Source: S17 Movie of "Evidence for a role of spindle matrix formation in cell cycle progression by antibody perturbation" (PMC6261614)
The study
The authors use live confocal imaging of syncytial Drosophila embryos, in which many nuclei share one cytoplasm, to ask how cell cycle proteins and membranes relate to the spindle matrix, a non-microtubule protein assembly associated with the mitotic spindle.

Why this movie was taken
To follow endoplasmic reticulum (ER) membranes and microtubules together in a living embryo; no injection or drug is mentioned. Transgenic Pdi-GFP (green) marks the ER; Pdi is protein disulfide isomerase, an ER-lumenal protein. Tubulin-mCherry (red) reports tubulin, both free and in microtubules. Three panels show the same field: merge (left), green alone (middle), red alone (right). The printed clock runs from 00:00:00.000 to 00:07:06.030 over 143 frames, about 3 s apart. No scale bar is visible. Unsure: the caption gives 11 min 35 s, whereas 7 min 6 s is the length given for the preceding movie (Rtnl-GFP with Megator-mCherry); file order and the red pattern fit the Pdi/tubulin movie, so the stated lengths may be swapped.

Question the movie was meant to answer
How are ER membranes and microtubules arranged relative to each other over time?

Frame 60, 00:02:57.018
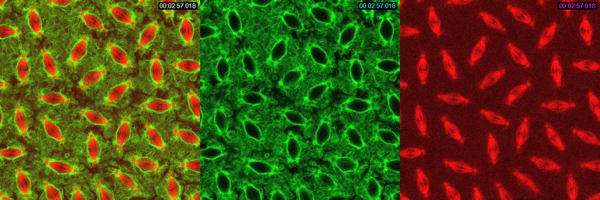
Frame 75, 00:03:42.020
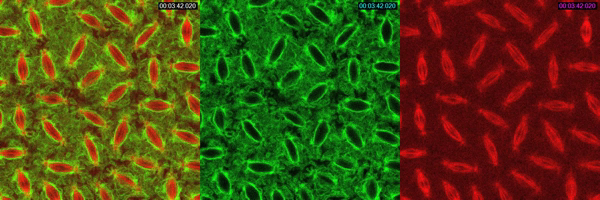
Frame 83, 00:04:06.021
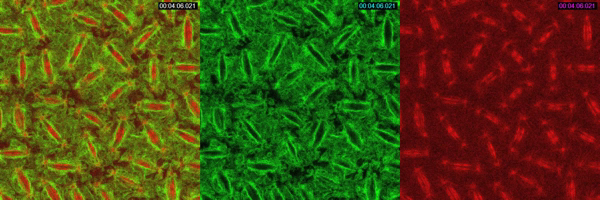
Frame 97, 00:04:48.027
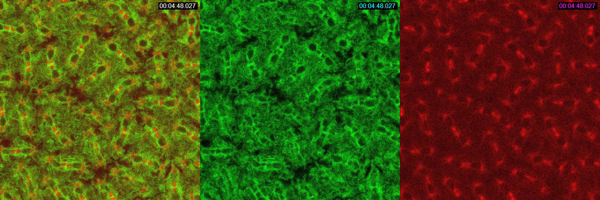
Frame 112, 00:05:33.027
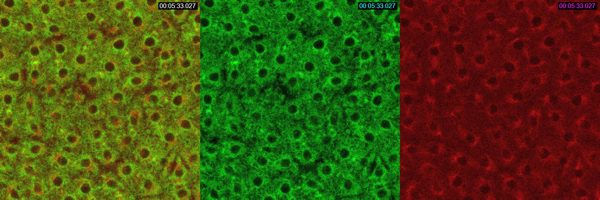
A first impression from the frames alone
The compacting central spindle is a pair of tubulin beads with a tubulin-poor gap at the midline. Frames: as midzone bundles shorten, several spindles show two bright Tubulin-mCherry segments along the spindle axis with a dimmer gap between them, most clearly at frames 86-90. By frames 94-97 many look like one bundle. The notes describe only compact bundles. Established: antiparallel overlap is expected to contain more tubulin, and a dark midline is familiar mainly from antibody staining, where masking is suspected. Inference: the gap could be a crosslinker-dense overlap that disfavours the tagged tubulin, two half-spindle bundles with little overlap, or ER membrane crossing the midzone as the envelope pinches. The spread across many spindles argues against noise, but the gap is close to the resolution limit.

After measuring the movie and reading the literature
Late-division spindle midzones show two tubulin beads
In dividing fly-embryo nuclei, the shrinking bundle of microtubules left between the separating chromosomes looks like two bright tubulin segments with a dimmer middle, and in most of the bundles measured the dim middle was there before ER membrane gathered at the same place.

What cannot be tested comes first: no Feo/PRC1, EB1, second tubulin tag or z-stack is available, so the cause of the gap is inferred. What is seen is firm.

As a fly embryo's nuclei finish dividing, the spindle shrinks to a short bundle between the daughters. The first reader saw two tubulin beads with a dim middle. In 20 of 20 measured midzones the averaged axial profile has two peaks, with a mean dip of 17%. Flat bundles with the measured noise give a dip in only 38% and rarely above 7%; profiles across the bundles never show it (0/20). One spindle in one frame would not be convincing.

It repeats in three other embryos, unequally: 25-28 of 28-30 midzones in S9, 18 of 22 in S2 at its clearest frame but 13 of 22 at f112 and f118, and weakly in the coarse S3. The source paper even pictures it: paired beads are plain in Fig 1C at 5.54, without comment in the passages read. Fig 9, which uses this movie, shows metaphase only.

Two findings revise the first reading. First, compaction does not create the gap. The equator is already dimmer at metaphase and its brightness stays nearly constant from frame 72 to 94 while the bright flanks move inward. Later the flanks fade, approach from about 6 to 4 pixels, and the bundle looks single. Second, ER does gather at the middle, as published for this marker, but 17 of 19 spindles already had the dip four to eight frames before their own Pdi peak, against about 11% expected by noise. The dip then shrinks as Pdi grows. Two of 19 do not show this order, and dip and Pdi bump correlate across spindles at r 0.4-0.6, so ER may help to maintain the gap or both may reflect focus. This ordering comes from one embryo.

The likeliest account is two half-spindle bundles with less polymer where they meet. A crosslinker-dense overlap that disfavours tagged tubulin, or bundle geometry in a single plane, remains possible. Chromator-GFP also dips in 20 of 24 S2 midzones, but crosstalk cannot be excluded, so it does not decide.

The nearest known appearance is the unstained overlap in fixed human cells. What is left as new is modest: a count with a genetic tag in living syncytial embryos, and the order relative to ER.

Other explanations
1) ER opens the gap: about 8%. For each spindle's own Pdi onset, the tubulin dip exceeds 0.05 already 4-8 frames earlier in 17 of 19 (chance for a flat bundle about 11%), and in 17/20, 17/19, 15/17 for other onset thresholds, while the Pdi centre is then still lower than its sides on average (-3; bump already >0 in 1-3). As Pdi rises from +5 to +51 (f86-97) the dip falls from 17% to 6%. Against my reading: 2 of 19 do not show the order, one spindle has no sustained Pdi onset at the main threshold, and dip and Pdi bump correlate across spindles (r about 0.4-0.6 at f86-90), so ER could help maintain the gap, or both share focus. This was tested in one embryo only.
2) Crosslinker-dense overlap that disfavours tagged tubulin: about 22%, untested. Antibody masking itself cannot act on a genetic tag.
3) Focal geometry (bowed bundle): about 12%, untested without stacks.
4) Noise, compression, display: about 3%.

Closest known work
Nearest for appearance: PMC6043910 (opened in full): in fixed human cells the midzone overlap goes unstained by conventional tubulin antibodies and is recovered after air-drying. Same look; differs in being fixation/antibody-dependent.
Nearest for this tissue and marker: PMC4331435 (passages): Pdi-GFP gathers at the spindle midzone at telophase in syncytial embryos, with line profiles. Same ER spot; imaged with histone, so no tubulin timing in passages read. PMC6932760 (passages): Rtnl1 and ReepB at the midbody.
PMC3080273 (passages): plus ends move to the equatorial overlap in embryo anaphase B; no paired tubulin beads in passages read.
PMC10634869, PMC8500333, PMC1894651, PMC4114980: passages opened; midzone overlap, compaction, Polo/Feo, Chromator; no live tubulin gap found.
Left as new: the count of the gap with a genetic tubulin tag in living syncytial embryos, and its order relative to ER arrival. Older live-tubulin papers outside the open corpus were not checked.

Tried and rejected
Fixed-position kymographs suggested inversion to a central peak after f92; tracking showed field drift of about 1.9 px by f94 and 3.4 px by f97. Loose S2 segmentation mixed asters with midzones and hid the dip (stricter). ER opening the gap: rejected as initiator by timing at four thresholds. Chromator as an independent polymer marker: withdrawn, because the bleed-through check could not exclude crosstalk. Single-frame single-spindle claims: rejected. Searches for a live gap in Drosophila midzones found no direct report, which is weak evidence.

